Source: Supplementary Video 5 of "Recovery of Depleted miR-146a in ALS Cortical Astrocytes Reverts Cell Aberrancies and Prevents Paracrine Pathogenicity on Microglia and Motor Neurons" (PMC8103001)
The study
The authors culture astrocytes from the cortex of 7-day-old wild-type and SOD1-G93A (mSOD1) mice for 13 days in vitro, treat some mSOD1 cultures with pre-miR-146a or the compound vinyl sulfone, and study the astrocytes and their effects on motor neuron-like cells and microglia.

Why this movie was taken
It belongs to the set on calcium signalling with 100 µM glutamate. From the order of citation it is most likely the untreated wild-type culture, but no label confirms this. Cells are loaded with the calcium dye Fura-2 and shown in pseudocolour; the colour code refers to the 340/380 nm ratio, and a higher ratio means higher intracellular calcium. The hue scale is not given in the text. Single panel, 40x objective. Image pairs were taken every 250 ms; full recordings had 5 min baseline, then 10 min after glutamate. Which part is shown, the playback speed and the scale are not stated.

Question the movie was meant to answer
Does the calcium signal change in these astrocytes during the recording, in which cells, and how often?

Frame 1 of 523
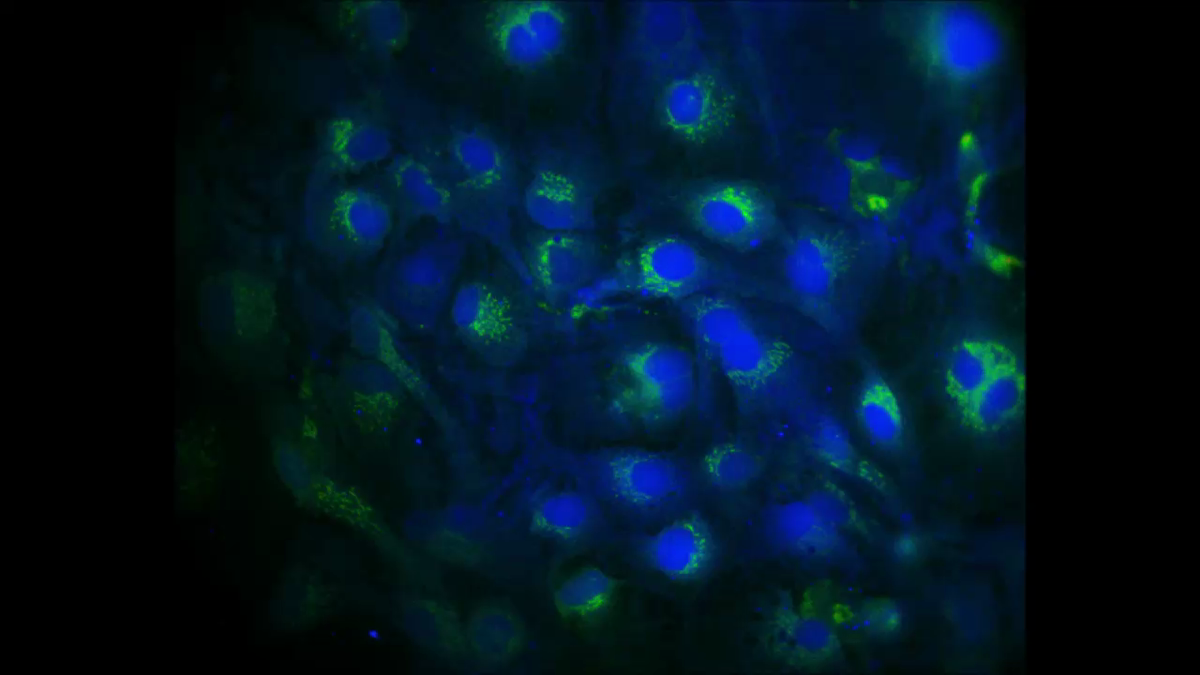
These are cortical astrocytes from 7-day-old mouse pups, grown for about two weeks into a flat, overlapping sheet; this is probably the untreated wild-type culture. Astrocytes are not known for firing action potentials; they signal largely through calcium. In other astrocyte cultures, glutamate activates mGluR5, phospholipase C makes IP3, and IP3 receptors release calcium from the endoplasmic reticulum. SERCA pumps then refill the store, and repeated release and refilling gives oscillations. Glutamate uptake with sodium can add calcium entry by reversing the sodium-calcium exchanger, and gap junctions or ATP can pass the signal between neighbours. The experiment asks how 100 µM glutamate drives this machinery.

Most cells look near rest: nuclei and thin surrounding cytoplasm share one end of the pseudocolour range, probably low ratio, and no whole cell stands out as flooded with calcium. Short threads and grains crowd beside each nucleus with a different ratio. They look like mitochondria, perhaps with other organelles, that trapped dye during loading, so their ratio need not report cytosolic calcium. A few compact or spindly cells differ throughout, perhaps stressed cells or another cell type. Two closely paired nuclei share one organelle-rich territory, suggesting a binucleate cell. One frame cannot say whether glutamate is already present.

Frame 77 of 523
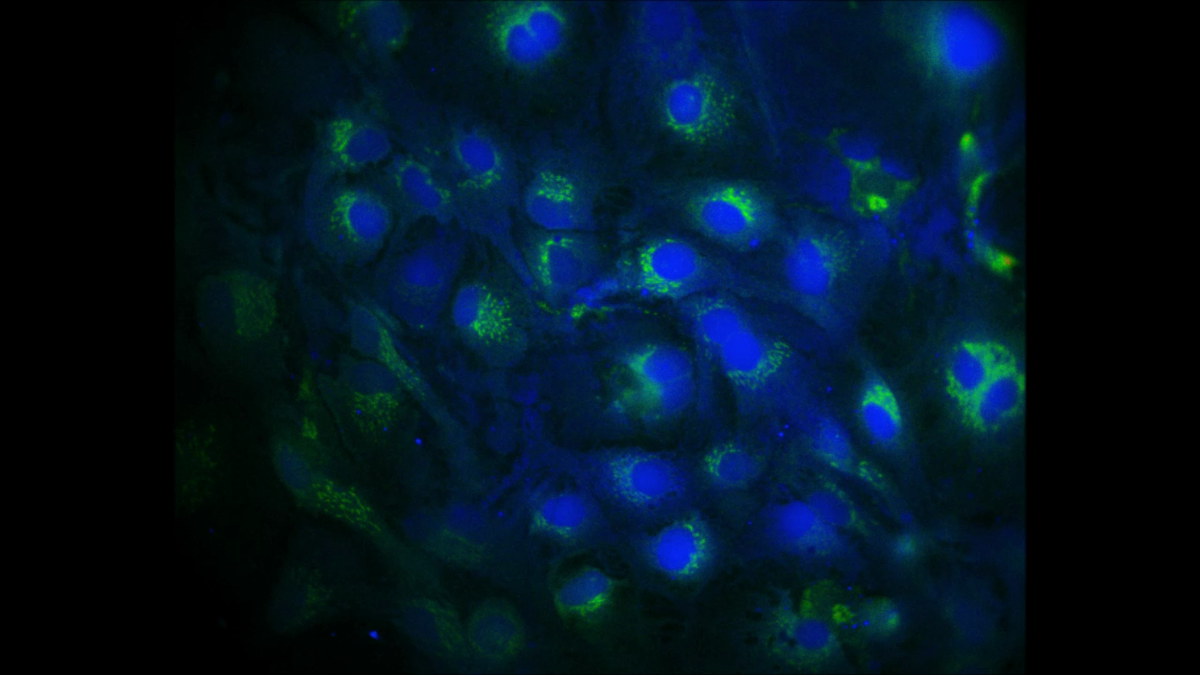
The astrocytes show no calcium rise in this interval: no cell's nucleus or surrounding cytoplasm shifts in ratio and returns, and nothing spreads from one cell to the next. Leak and pump fluxes across the plasma membrane and endoplasmic reticulum are therefore probably balanced, with too little IP3 to trigger store release across a whole cell. The evidence is six separate images, because the movie holds each one for about 15 frames, or roughly 26 seconds if it evenly spans the full recording. A transient of a few seconds could fall between them, and small events in thin processes could be lost in the dim cytoplasm. This quiet fits a culture that has not yet met glutamate, and on the same timing these frames fall within baseline, but glutamate present without a response cannot be excluded.

The threads and grains beside the nuclei keep both their ratio and their arrangement, as in the paired-nucleus cell. That is compatible with dye trapped in organelles, though a resting cytosol would look just as constant; a cytosolic rise would be the better test. The compact and spindly cells also stay essentially unchanged, so their different ratio is a lasting state rather than a transient caught at its peak.

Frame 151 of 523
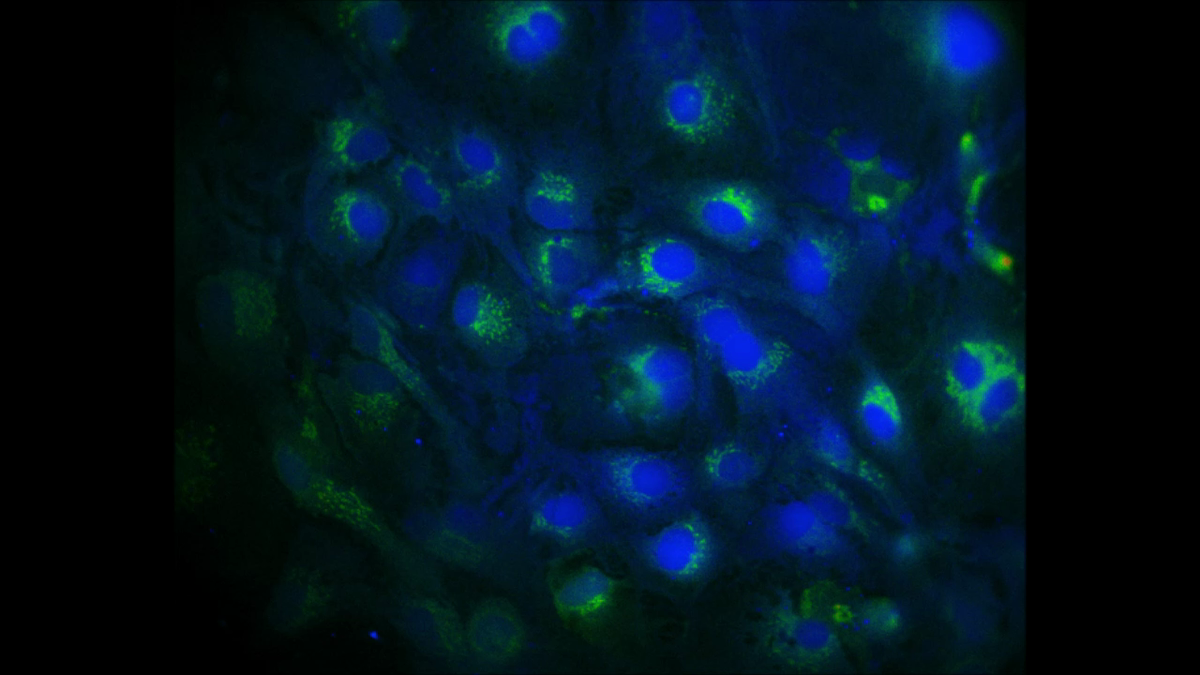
One astrocyte now raises its calcium: the cell near the lower margin with a bright crescent of organelles. Its thin outer cytoplasm begins to shift around frame 91 and goes clearly further at frame 106, while its nucleus has hardly moved; by frame 121 the nucleus has followed, and it is still raised at frame 151. A rise that starts in thin cytoplasm and then fills the nucleus is a cytosolic signal spreading through the cell, not dye in the organelles. IP3-driven store release or calcium entry at the cell edge could start it. The nucleus stays raised in three successive images, roughly 50 seconds or more if the movie evenly spans the full recording, so entry or continued release probably sustains it. On that same timing glutamate would arrive near frame 174, which would make this a spontaneous rise.

The rounded astrocyte next to it shows at most the beginning of a shift, and the paired-nucleus cells and most others stay at rest, so no wave crosses the culture. One end of the spindly cell near the field's edge also moves slightly further along the ratio scale, peaking near frame 136 and then partly falling back. A local calcium rise in a stressed cell is possible, but so small a spot is weak evidence.

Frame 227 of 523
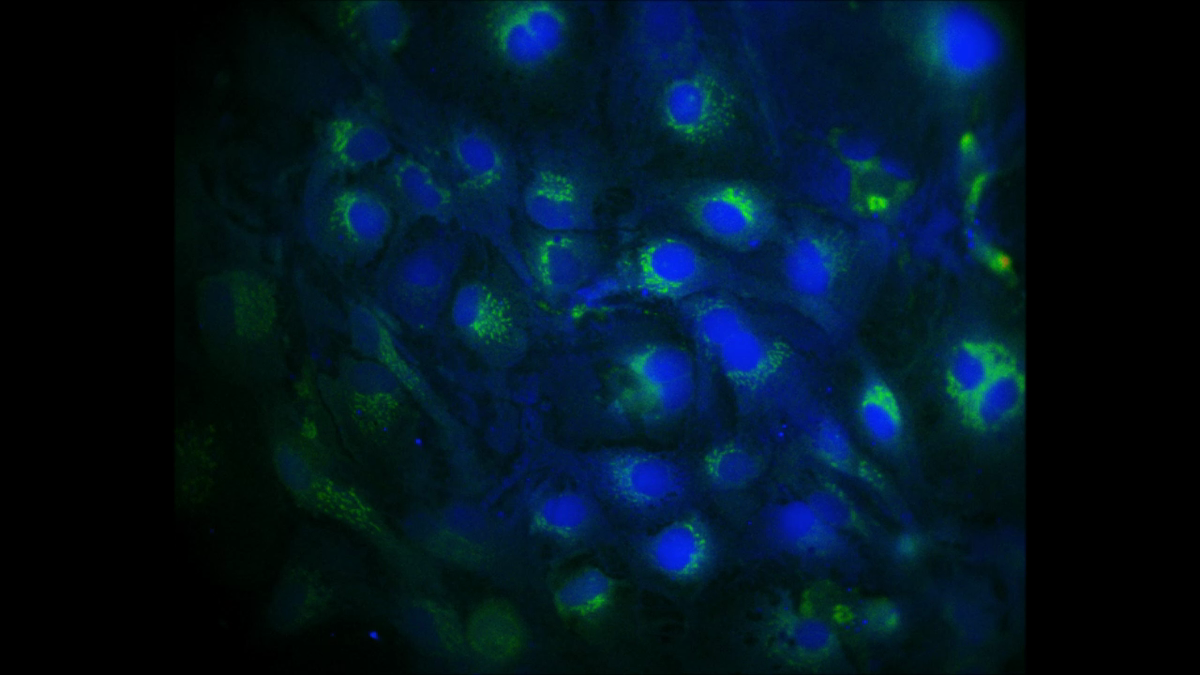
A rounded astrocyte at the dim lower margin raises its cytosolic calcium while its neighbour, the crescent cell, clears the earlier rise. The crescent cell's nucleus falls step by step and is close to rest by frame 226. The rounded cell's nucleus and surrounding cytoplasm creep upward from about frame 151, then jump near frame 211 and go a little further by frame 226, approaching the ratio of its own perinuclear threads. A slow climb followed by a jump suggests IP3 building up until its receptors release the store together, though calcium entry is possible and weak signal makes this cell's ratio less certain.

The two cells peak about 100 frames apart, roughly three minutes if the movie evenly spans the full recording. Waves in astrocyte cultures travel at about 9 to 23 µm per second (PMC5640625) and would cross to a neighbour within seconds, so a direct wave is unlikely; a slow messenger or chance could explain the order. A thin process near the upper margin also shifts at frame 196 and is mostly back in the next image.

Most astrocytes, including the paired-nucleus cells, stay steady. If glutamate arrived near frame 174, the culture shows no synchronous response, whereas flat cultured cortical astrocytes given an mGluR5 agonist nearly all respond with a peak and plateau (PMC10886878). Either that timing is wrong or few cells here are responsive.

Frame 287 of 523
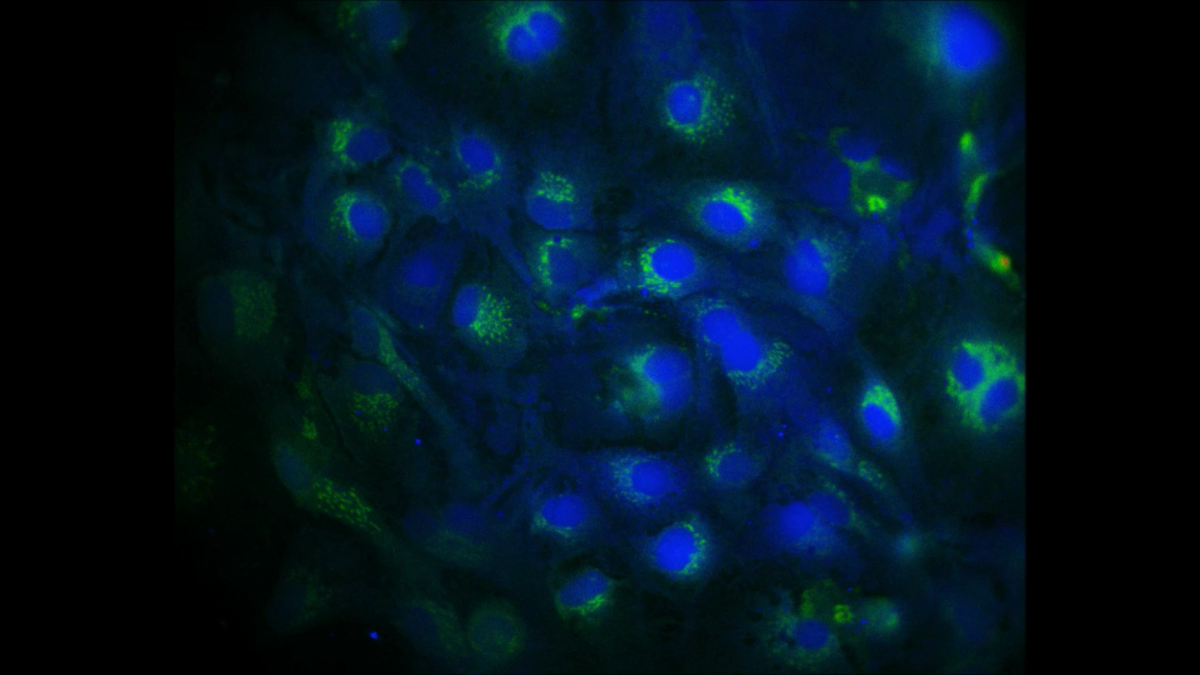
The rounded astrocyte at the lower margin clears its calcium slowly. It is still at its peak in the image from frame 241, then its nucleus and cytoplasm fall a little in each image, with roughly a third of the rise left at frame 286. If the movie evenly spans the full recording, this recovery has already taken over a minute. SERCA refilling the endoplasmic reticulum and plasma membrane pumps exporting calcium probably drive the fall, slowed by continuing release or entry.

A second rise appears near the upper edge, in a dim astrocyte that lies above and partly over the cell with scattered organelles. Its broad thin cytoplasm shifts first, by frame 256, when its own nucleus has barely moved; by frame 271 the nucleus is raised while the cytoplasm below is already falling, and both are almost at rest by frame 286. The signal therefore probably starts in thin cytoplasm and moves toward the nucleus. The nucleus with scattered organelles stays flat throughout, so the dim cell above it is the likely owner.

These two cells are far apart, and most cells between them stay steady, so separate store release events are more likely than a travelling wave. A thin strand beside the central pair of cells begins a weak shift by frame 271, with an unclear owner. Such sparse activity could be spontaneous or a patchy glutamate response.

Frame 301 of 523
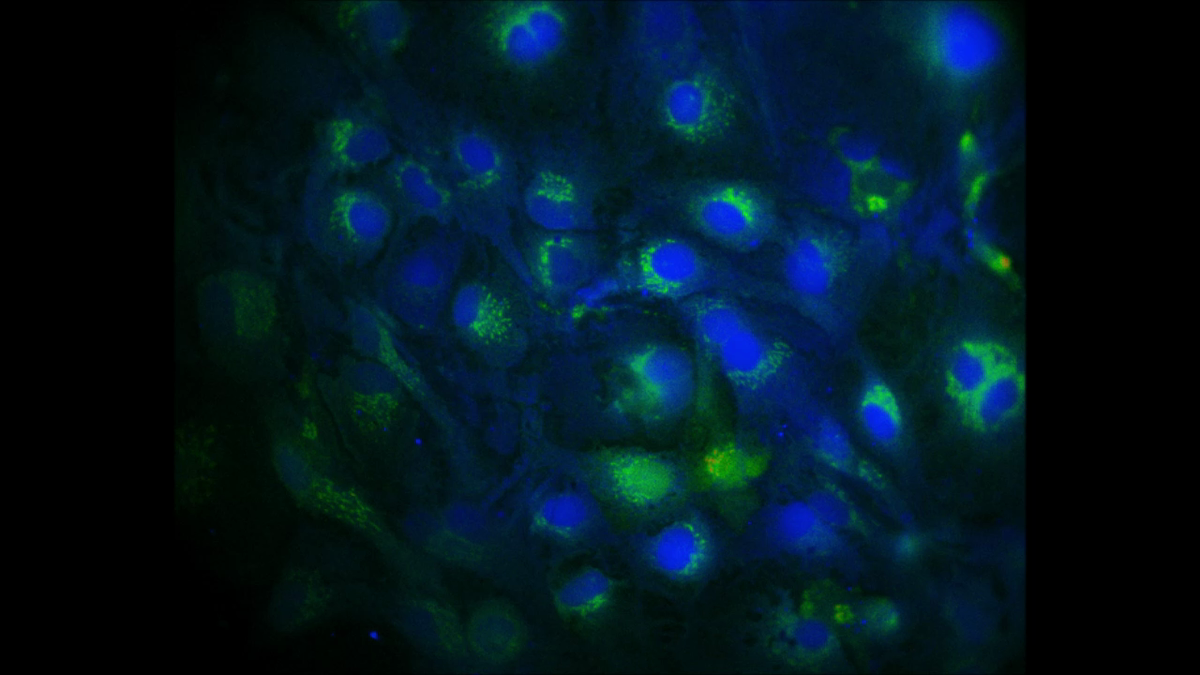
Two adjacent astrocytes in the middle of the culture now raise their calcium together, the strongest response so far. In each, nucleus and surrounding cytoplasm leave the resting ratio, so the rise is cytosolic, probably driven by IP3 receptors emptying the endoplasmic reticulum. It also supports the earlier guess that the resting cells sit at the low end of the scale.

The smaller-nucleus cell goes somewhat further, and its signal fills a thin process running up toward the binucleate cell and a skirt below, outlining territory that was nearly invisible at rest. Its perinuclear grains reach the highest ratio, perhaps because mitochondria take up released calcium, although they already read higher at rest.

The large cell above the pair shifts slightly. The thin strand beside the larger-nucleus cell, which was already drifting upward, is a little higher again, and a patch of thin cytoplasm beyond the spindle-shaped cell shifts weakly; the binucleate cell itself and most others stay at rest. Coupling through gap junctions or ATP could link the pair. Waves in astrocyte cultures cross neighbouring cells within seconds (PMC5640625), far less than the gap between successive images if they evenly span the recording, so the order of onset cannot be read. A local glutamate response or spontaneous activity remains possible.

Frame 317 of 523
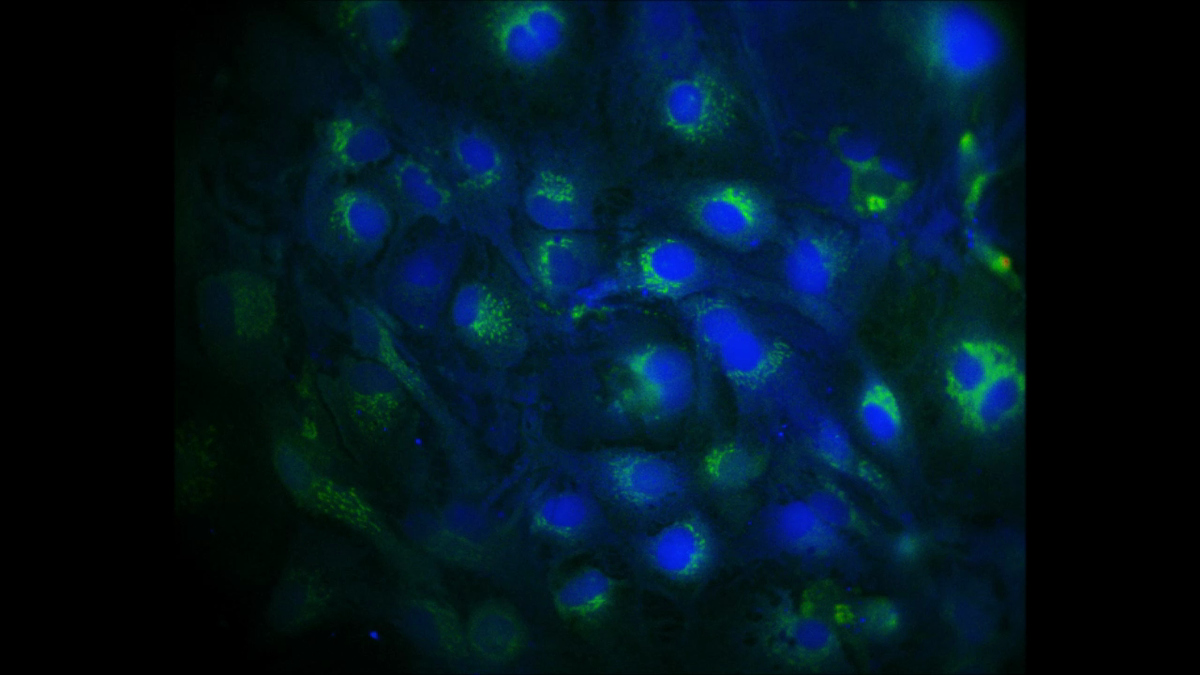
The two adjacent astrocytes are clearing their calcium, so their shared rise was a transient rather than lasting overload. Both were high in the previous image; in this one the larger-nucleus cell keeps about a fifth of its rise and its smaller-nucleus partner about a third, while the partner's process and skirt fade back toward the background. SERCA and plasma membrane pumps probably drive this fall; the partner's lag may reflect its higher peak, slower pumping or continued release. Most of the recovery fits between two successive images, about 26 seconds apart if the movie evenly spans the full recording.

The partner's perinuclear grains also drop from their peak but remain distinct. Mitochondria releasing calcium they had taken up could explain this, but so could falling cytosolic signal above and below them. The large cell above the pair loses over half of its slight shift, suggesting it had a weak rise of its own.

A new rise begins elsewhere. The thin cytoplasm between the spindle-shaped cell and the binucleate cell at the field's edge shifts over a broad area, and that cell's nuclei have hardly moved yet. Calcium may be entering or being released in thin cytoplasm first, though overlapping cells make the owner uncertain. The central binucleate cell stays near rest.

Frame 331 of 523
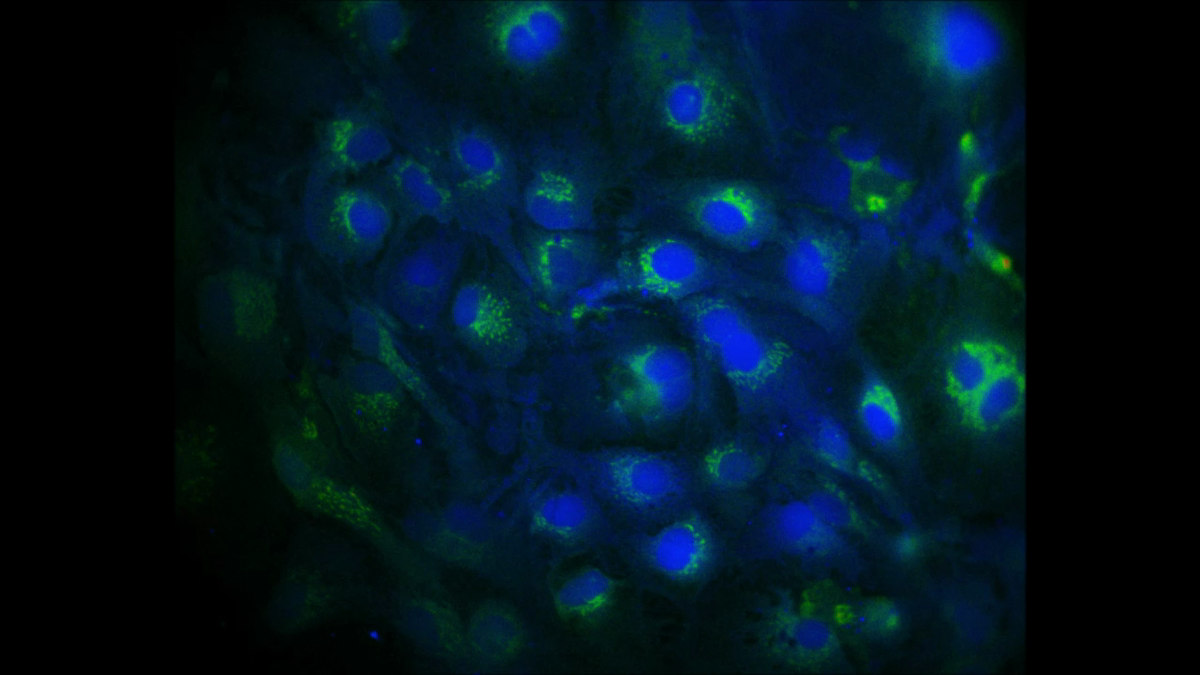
The smaller-nucleus partner nearly finishes clearing its calcium: its nucleus keeps only about a tenth of its rise, and its skirt has all but vanished. The larger-nucleus cell is back at rest. The partner therefore has the longer tail, probably as SERCA and plasma membrane pumps catch up with its larger load. Its perinuclear grains still read high while the cytosol approaches rest, which favours a lasting organelle signal, with calcium uptake adding at most to the peak.

The dim astrocyte near the upper edge, above the cell with scattered organelles, raises its calcium again across nucleus and thin cytoplasm. The same territory rose near frame 256, so one cell is probably repeating its store release, with these two rises five images apart, about two minutes if the movie evenly spans the full recording.

The rise at the field's edge goes on. The thin cytoplasm beyond the spindle-shaped cell stays shifted, and the binucleate cell there begins to follow, with its cytoplasm and both nuclei moving slightly. Spread through one large cell, or from an overlying neighbour into it, would both look like this. The central binucleate cell and most other astrocytes remain at rest.

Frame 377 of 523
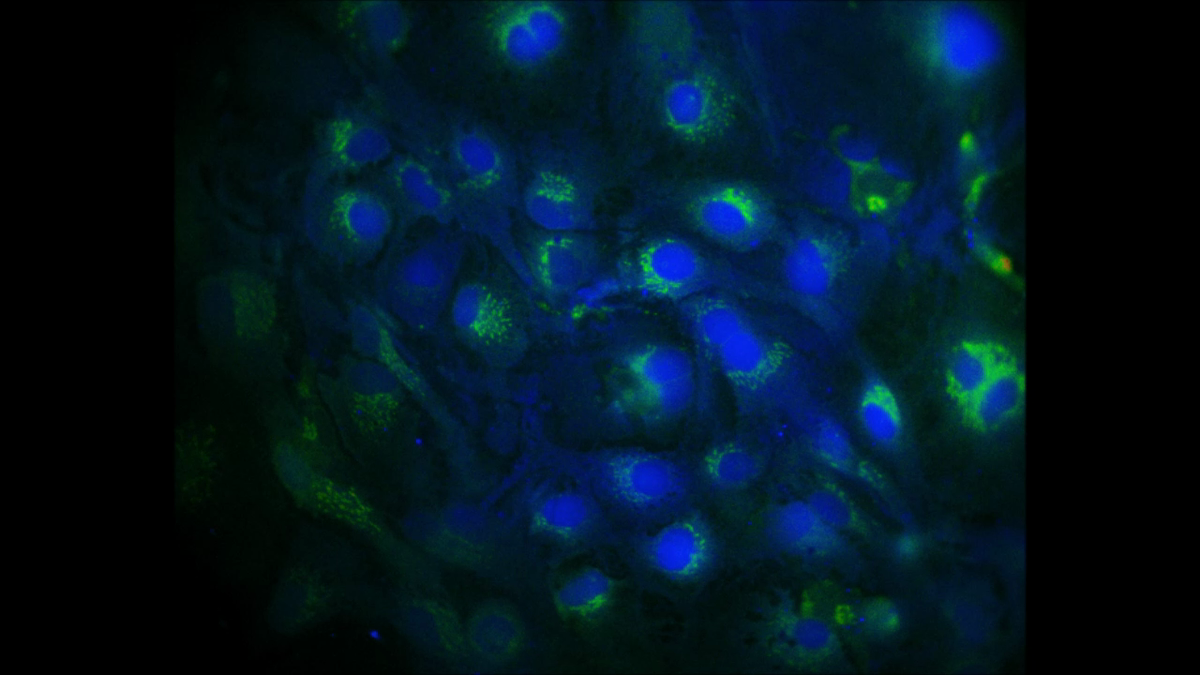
The binucleate astrocyte at the field's edge completes a slow, broad rise. The thin cytoplasm beside it peaks near frame 346; the cell's two nuclei and the cytoplasm around them go highest by about frame 361 and have begun to ease at frame 376. Both nuclei rise, as expected if they share one cytosol, and the lag behind the thin cytoplasm supports spread inward, by calcium-triggered release or diffusing IP3.

A new astrocyte raises its calcium below the spindle-shaped cell, where two nuclei overlap. One nucleus edges up from frame 346 and by frame 376 has clearly moved, together with the thin cytoplasm around it, so IP3-driven store release is a likely source. The overlapping nucleus stays near rest. Two nuclei in one cytosol should rise together, so these are probably two cells lying over each other, with no clear transfer between them.

The dim astrocyte near the upper edge falls partway by frame 361, then rises again at frame 376, its third rise, from a level above its first resting ratio. The nucleus end of the long, organelle-rich cell at the dim left margin holds a weak rise from about frame 346. The earlier pair and the central binucleate cell are at rest. Activity is wider than before but still unsynchronised, compatible with spontaneous events or a patchy glutamate response.

